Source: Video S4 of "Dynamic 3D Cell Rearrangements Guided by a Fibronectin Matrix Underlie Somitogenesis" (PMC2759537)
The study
The authors film live chick embryos in 3D over time to see how cells of the presomitic mesoderm become somites, the paired segments beside the neural tube, and test the role of the surrounding fibronectin matrix.

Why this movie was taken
It compares a control embryo (BSA, 100 µg/ml; upper) with one given a 70 kDa amino-terminal fibronectin fragment (100 µg/ml; lower), used to inhibit fibronectin matrix assembly. Each was added after one somite pair had formed in culture. The opening has grey bright-field sequences of the boxed regions beside tinted whole-embryo views. Later fluorescence close-ups show cells carrying GFP, electroporated as a mosaic so only some cells are bright; they appear to be from the treated embryo, but the last frame carries no treatment label. The final part uses frozen frames to look at cell protrusions. Two-photon stacks were taken every 10 min for 6-8 h; a clock in minutes and a ruler in µm are printed on the close-up.

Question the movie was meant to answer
Does blocking fibronectin matrix assembly change somite formation, or the shape, arrangement, movement or protrusions of the cells, and if so how?

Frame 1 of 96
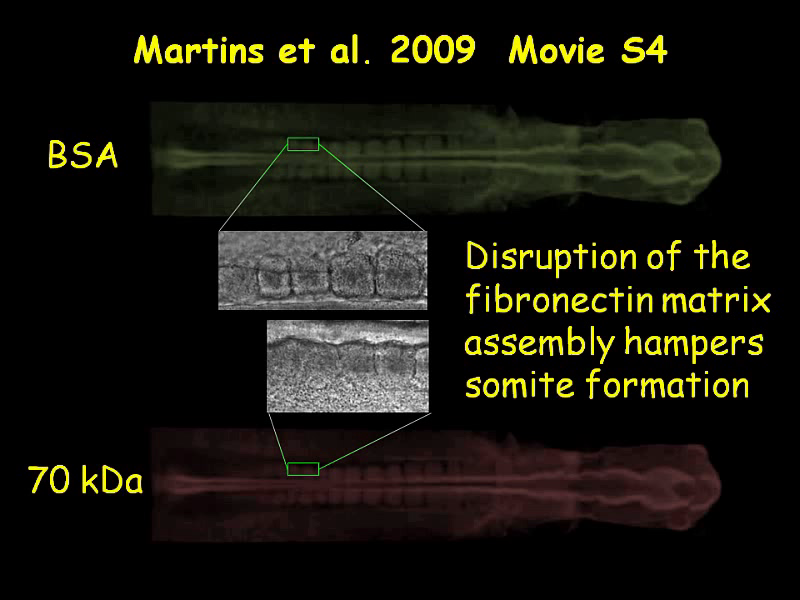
The chick embryo is laying down its body segments here. On each side of the neural tube, the presomitic mesoderm is a strip of mesenchymal cells that matures toward the head. From other work, a segmentation clock sets where each boundary forms, roughly every 90 minutes. Cells at the front end then separate across a cleft, elongate, and polarise into an epithelial ball, the somite. Fibronectin, bound through integrins (mainly α5β1) and pulled by the cells into fibrils, surrounds this tissue and probably gives cells a basal surface to anchor and orient on. The 70 kDa fragment occupies fibronectin assembly sites on cells, so new fibrils should fail to build. The clock may not be spared: in chick embryos made to express this fragment, clefts were incomplete and clock-gene patterns changed, although about the usual number of somite-like blocks formed [PMC9266262]. The experiment asks which steps depend on that matrix.

In the BSA embryo, segmentation has produced several discrete blocks, separated by sharp clefts and with distinct margins, with unsegmented mesoderm tailward. In the 70 kDa embryo, the mesoderm shows only faint, partial clefts near its headward end and is otherwise continuous, although its scalloped edge hints at some segmental patterning. With no clock shown, I cannot yet say whether this is the starting difference or one that developed under treatment; cell shapes are not resolved.

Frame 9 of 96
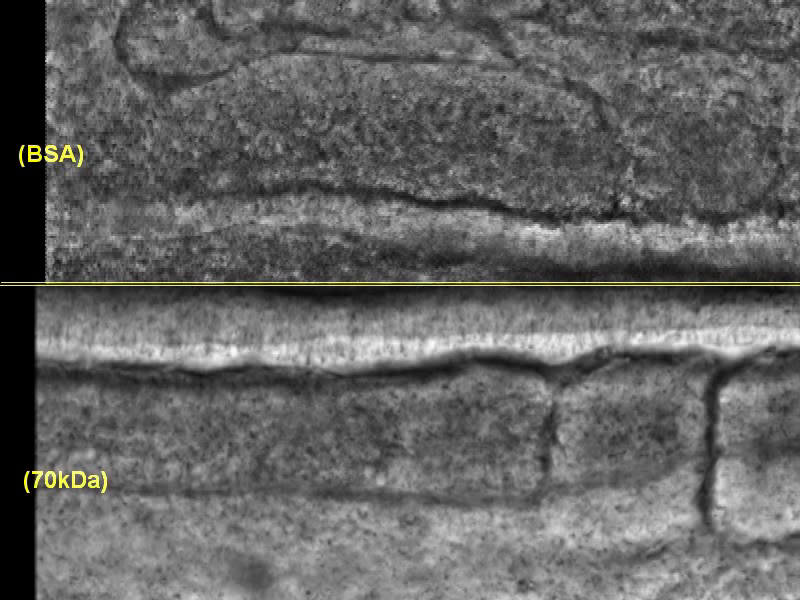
Both embryos still have a long, unsegmented presomitic strip waiting to be cut into somites, so this view probably opens the time-lapse. In the BSA embryo the mesoderm is continuous tailward of a curved, partly resolved cleft, with a distinct gap separating it from the neural tube. The 70 kDa embryo already has a deep cleft across the strip and, tailward of it, a thinner, less even one. About one somite length further tailward, a very faint curved edge inside the strip may mark the next boundary, although the margin facing the neural tube is still smooth there.

The treated tissue is therefore at least as well segmented as the control here. These clefts probably formed, or were started, on fibronectin assembled before the fragment could act; from other work, the 70 kDa fragment mainly blocks new assembly rather than dissolving existing fibrils.

This weakens the possibility I left open earlier that the contrast was there from the start: the opening insets probably show a later stage. Without a clock that order is inferred, and cell shapes remain unresolved.

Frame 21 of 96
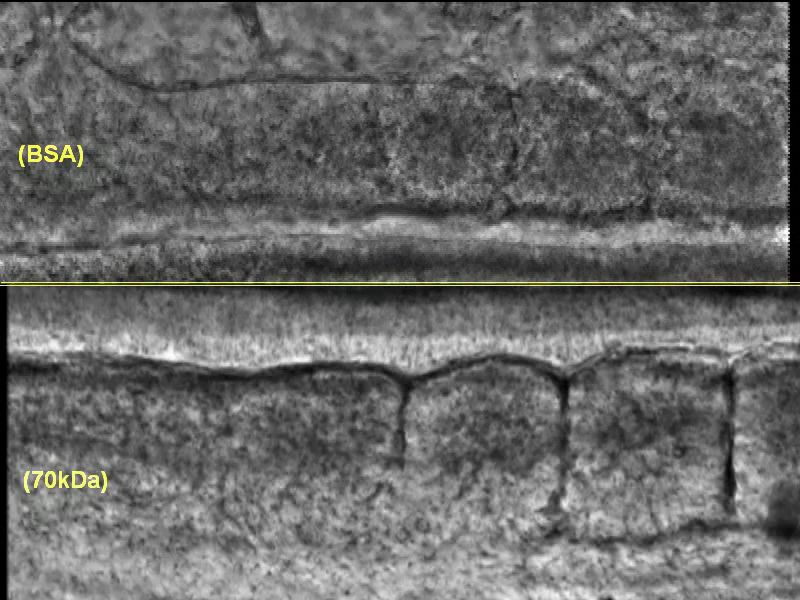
Both embryos are still cutting somites from the front of the presomitic strip, so the 70 kDa fragment has not stopped segmentation. In the BSA embryo a new cleft appears tailward of the curved one. It starts as a dark line inside the strip, separated from the neural-tube side by unbroken tissue, and then reaches that margin. By the end, a rounded outline marks a probable second boundary forming behind it.

The treated embryo also adds one boundary. The faint arc becomes a curved edge that is darkest inside the strip, then a notch forms at the medial margin, and finally a distinct cleft lies about one somite length behind the previous one. So in both embryos cells seem to part within the tissue before the margin pinches, though focal depth could favour one part of the cleft. The cleft that was thin before now reaches much farther laterally, while the newest crosses only the medial part of the strip. The medial margin bulges between clefts, suggesting that cells are still rounding up into blocks.

The regular spacing suggests that boundary positioning still works, although clock activity is not reported here, and the new cleft may be using fibronectin laid down before treatment. The next boundaries test whether that supply lasts.

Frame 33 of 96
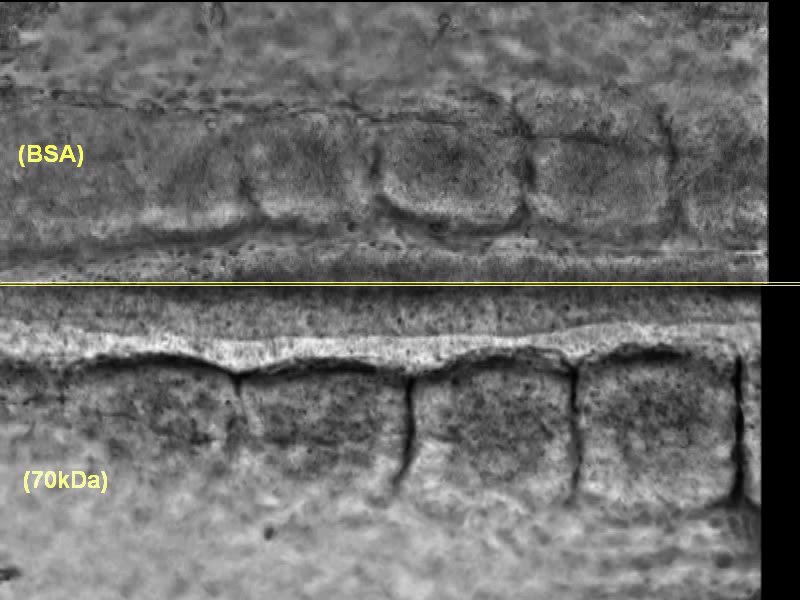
Both embryos add another boundary, so the patterning that spaces segments probably still works under the 70 kDa fragment; the treated one appears about a somite length behind the last. In the BSA embryo, once focus returns, the boundary outlined earlier has become a real cleft. A new one has begun a segment further tailward, on the neural-tube side, and the somites ahead have rounded corners and distinct margins.

In the treated embryo, the cleft that was medial before now cuts much deeper laterally, and the oldest somite has a darker core within a paler rim, compatible with cells arranging as an epithelium around a core. The newest boundary looks weaker. Its medial margin indents early and by the end carries a short, sharp slit, but beyond that only a faint line enters the strip. Probably the tissue can mark and pinch this boundary but separates slowly as pre-existing fibronectin runs short. The control's newest cleft is also partial, so normal immaturity or focal depth could explain this; the next boundary should help decide.

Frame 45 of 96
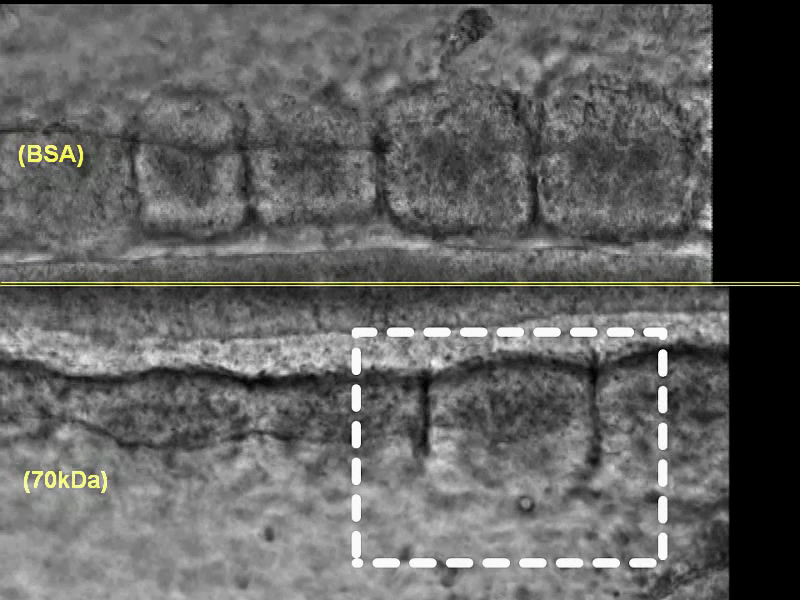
The two embryos now diverge: the BSA mesoderm keeps turning segments into somites, while the 70 kDa mesoderm fails to hold its newest boundary. In the control, a curved outline behind the youngest segment becomes a straight, complete cleft. Its somites now have sharp margins, paler rims and darker cores, as expected if cells are epithelialising around a core.

In the treated embryo, the short medial slit lasts through the first part of this interval, then fades to a shallow dent. The bulging margin flattens, and the tailward strip looks narrower and continuous. I favour real loss of separation here, because the medial edge stays sharp. The two older clefts remain dark beside the neural tube but look shorter laterally, which a shift of focus could produce. A lengthwise line in the treated strip also becomes wavy at about somite spacing, perhaps a trace of segment positions, but it runs across somites ahead, so I cannot call it the mesoderm's lateral margin.

This argues against the normal immaturity I left open, and my "separates slowly" was too mild: the newest boundary regresses. Probably, without new fibronectin fibrils, its cells cannot anchor a lasting basal surface and partly rejoin. In chick embryos expressing the fragment, fused somites were also seen [PMC9266262].

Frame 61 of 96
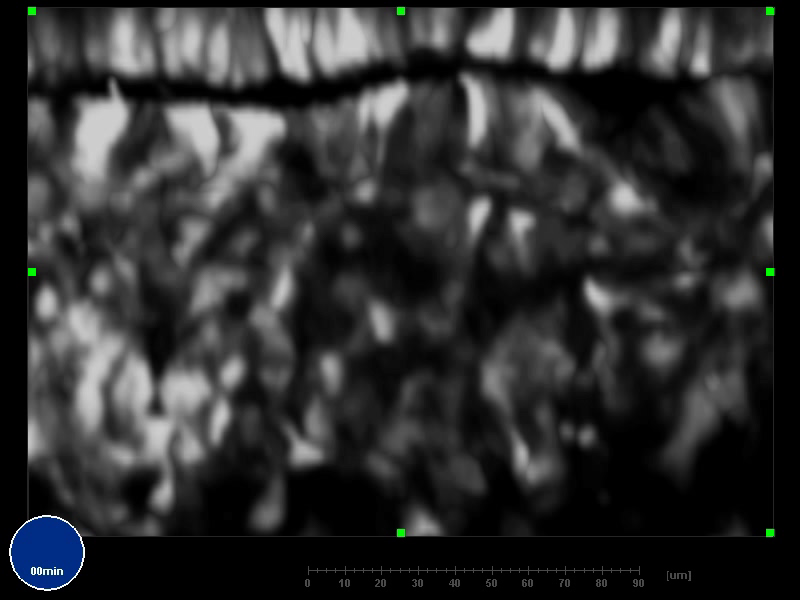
The treated mesoderm already has epithelial-like order at its medial edge before the cells finish becoming somites. The bright-field views stay frozen, so they add nothing on the lost boundary. The GFP close-up of the boxed treated region then restarts the clock at 0 min.

Several labelled mesodermal cells facing the neural tube are elongated, roughly 15-20 µm, with broad ends at the gap and tapering inner ends. One sends a thin process into the gap. The neural tube cells opposite are tightly columnar. Deeper mesodermal cells are rounder, less uniformly oriented and sometimes tailed, as expected for mesenchyme, and no clear cleft crosses them. Dark areas may simply be cells without GFP.

The medial cells probably oriented on fibronectin assembled before the fragment could act, so this is a baseline and not yet an effect of inhibition. What matters next is whether inner cells align and whether the medial cells keep their elongated shape.

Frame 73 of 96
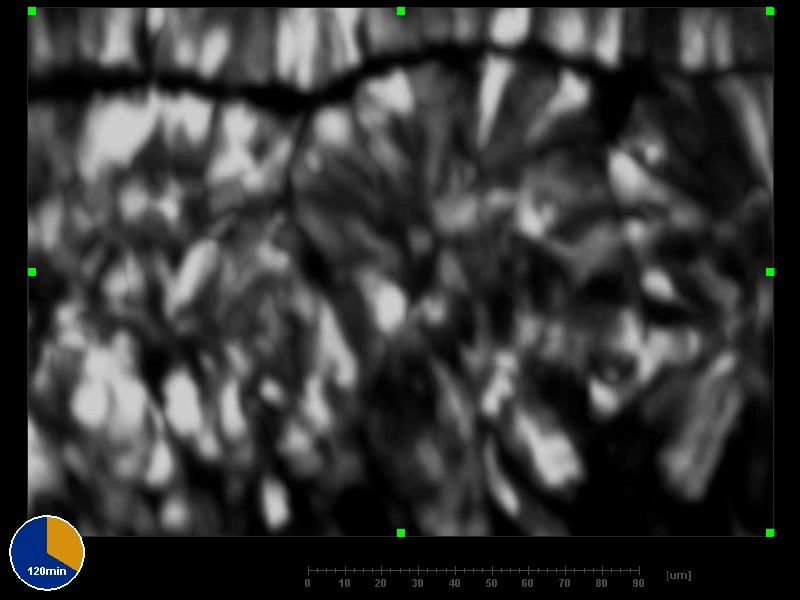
The treated mesoderm is forming an epithelial-like somite, so a boundary can still be built under the 70 kDa fragment. Medial cells keep their elongated shape and fan out, broad ends at the neural-tube gap and narrow ends converging inward. One cell beside the existing cleft first tilts its inner end toward that cleft and extends a bent foot (20-50 min), then withdraws it. By 80 min it has swung round to point toward the core, its broad end at the deepening notch. A deeper cell in the cleft region sends a process toward the notch by 20-30 min, shifts several micrometres that way, and by 70-110 min bears several short spikes. Protrusions therefore still form and retract.

On the other side of the block, dim cells line up obliquely from about 60 min. A dark seam shows beside them at 90-100 min, some 20-40 µm inside the tissue, and by 120 min it joins a notch on the neural-tube side as a narrow cleft. Alignment thus seems to precede separation, and the cleft becomes visible inside before it opens at the margin. Some lateral cells also elongate toward the centre, while core cells stay irregular.

Probably these cells orient on fibronectin assembled before treatment. The test is whether tissue beyond the new cleft, still less ordered, can do the same.

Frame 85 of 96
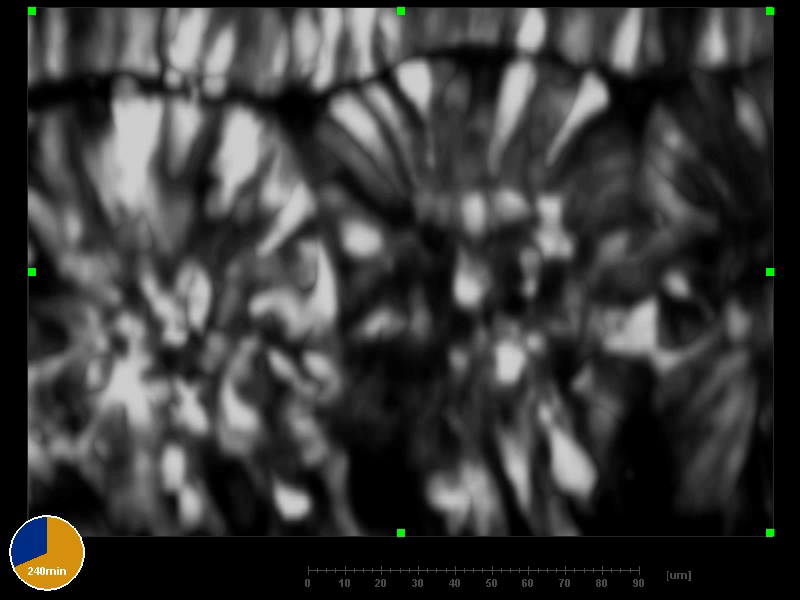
The tissue beyond the new cleft, which I set as the test, is now epithelialising too, even under the 70 kDa fragment. At 120 min its neural-tube-facing cells were blocky and irregular; by 240 min they are elongated and taper inward. A cell beside the cleft is compact at 160-180 min, then stretches from about 200 min until its broad end sits at the cleft and its thin end points to the core. The notch between the blocks also widens and holds, so my earlier claim that cells cannot anchor a lasting surface was too general. The plane shifts slightly and sharpens at 190 min, so small changes at that step need caution, but the stretching continues well after it.

In the older block, medial cells form an even fan, with bright bodies of about 20-24 µm and thin inner ends that bring some close to 30 µm. They border rounder core cells, some of which lie in an arc from about 190 min. Order remains weaker in the core and laterally, where the cleft's continuity is unclear. Probably existing fibronectin supports the medial surface first, or cells already committed no longer need much new matrix. Around 180 min, a medial cell bulges across the gap; rounded bodies then remain at the neural tube, perhaps blebs or cell fragments.

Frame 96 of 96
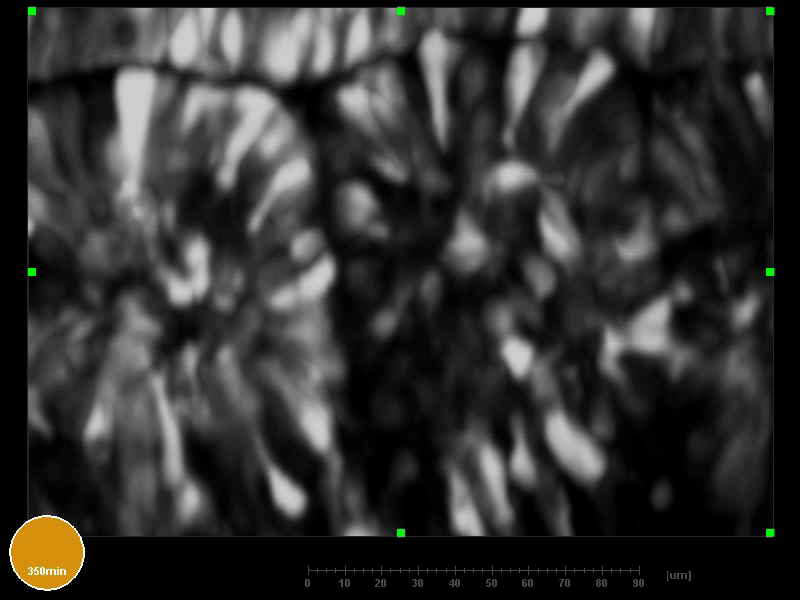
The younger block now closes into an epithelial-like somite, with cell order spreading from its medial face to its lateral side. At 240 min its lateral cells were short and jumbled. From about 280 min they lengthen, and by 350 min many point toward the core, broad ends outward. The cleft edge becomes a smooth line reaching most of the way across, which settles my doubt about its continuity. Beside it, a cell with a bent inward foot slowly straightens into a compact wedge based on the cleft. Core cells stay irregular, including a bent or paired U-shaped profile.

In the older block, the arc of core cells closes into a ring around a dark centre by about 260 min and breaks up again by 300 min, while the medial fan persists. Its core is still loose and irregular at the end. Most of the rounded bodies at the neural tube fade, one lasting to about 340 min.

If this is the treated embryo, either fibronectin already in place is enough to complete these somites, or cells already committed need little new matrix; new assembly then matters for later boundaries tailward. Without a matched control close-up or fibronectin label, delay or subtler defects can't be excluded.

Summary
Presomitic mesoderm becomes somites as a clock places boundaries and mesenchymal cells epithelialise against a fibronectin-rich surface (known from other work). In the unclocked bright-field part, both embryos start with a long unsegmented strip and add clefts (frames 9-33). The BSA embryo gains four boundaries and ends with a row of sharply bounded somites. The 70 kDa embryo gains one lasting cleft; its next boundary pinches into a short slit, then flattens (frames 28-44). The bright-field part and the GFP close-up have 36 views each and their young cleft opens at the same point, so they probably show the same six hours.

In the close-up, apparently of the treated region still holding clefts, medial cells are already elongated at 0 min. Cells align obliquely from about 60 min, a seam shows inside the tissue at 90-100 min, and a narrow cleft is open to the neural-tube side by 120 min. By 240 min the younger block's medial cells taper inward. From 280 to 350 min its lateral cells lengthen and point toward the core, while core cells stay irregular. Probably, committed somites can finish on older matrix or with little matrix, while later ones need new fibrils. In a related chick study, already determined tissue was less perturbed than younger tissue when fibronectin binding was blocked [PMC9266262].

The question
Partly answered. Blocking fibronectin assembly appears to impair later somites: from frame 21 to 45 the control gains complete clefts, whereas the treated embryo gains none that last. The opening title says the same, but I rest this on the clefts. It is one embryo per condition, with focus drift and no fibronectin label. The apparent shortening of older treated clefts is probably optical, since the young cleft stays continuous in the GFP close-up.

Early boundaries still form, and cells there still elongate, align and turn inward (frames 61-96), so those behaviours are not abolished. The same paper's untreated GFP film (Video S3) shows similar elongation and swinging of cells beside clefts. Protrusions persist too: a bent foot extends and withdraws (20-70 min) and a cell at the cleft bears spikes (70-110 min); the untreated film also shows pseudopodia forming and retracting. Rates and numbers cannot be compared, because embryo, plane and somite stage differ.

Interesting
1. A started boundary regressed (frames 38-44) although it had formed about one somite length behind the last. Positioning may be separable from maintaining separation, but clock-gene patterns do change when this fragment is expressed [PMC9266262]. Moderately sure; focus could exaggerate the loss. Test: wash out the fragment while imaging labelled fibronectin, then stain for clock and boundary genes such as *EphA4*.

2. Clefts and cell order seem to start in different places. In both embryos a new cleft was first visible inside the strip and then reached the neural-tube side (frames 11-20), and the GFP seam did the same (90-120 min); the treated boundary that failed instead showed its slit only at the medial margin. Epithelial order runs from medial to lateral, as in the untreated film, perhaps because the neural tube side gives denser matrix or a signal. Fairly sure of the cell order, less of the cleft order, which focal depth could mimic. Test: film whole cleft volumes with labelled membranes and fibronectin, with and without a barrier beside the neural tube.

3. Cells lined up before their cleft was visible, and a cell by the older cleft swung its inner end round toward the core after extending a foot (0-120 min). Alignment may help open clefts. Sure of the sequence, not of causation; unlabelled gaps could mislead. Test: label membranes and fibronectin, then mosaically perturb Rac1 or integrin α5.

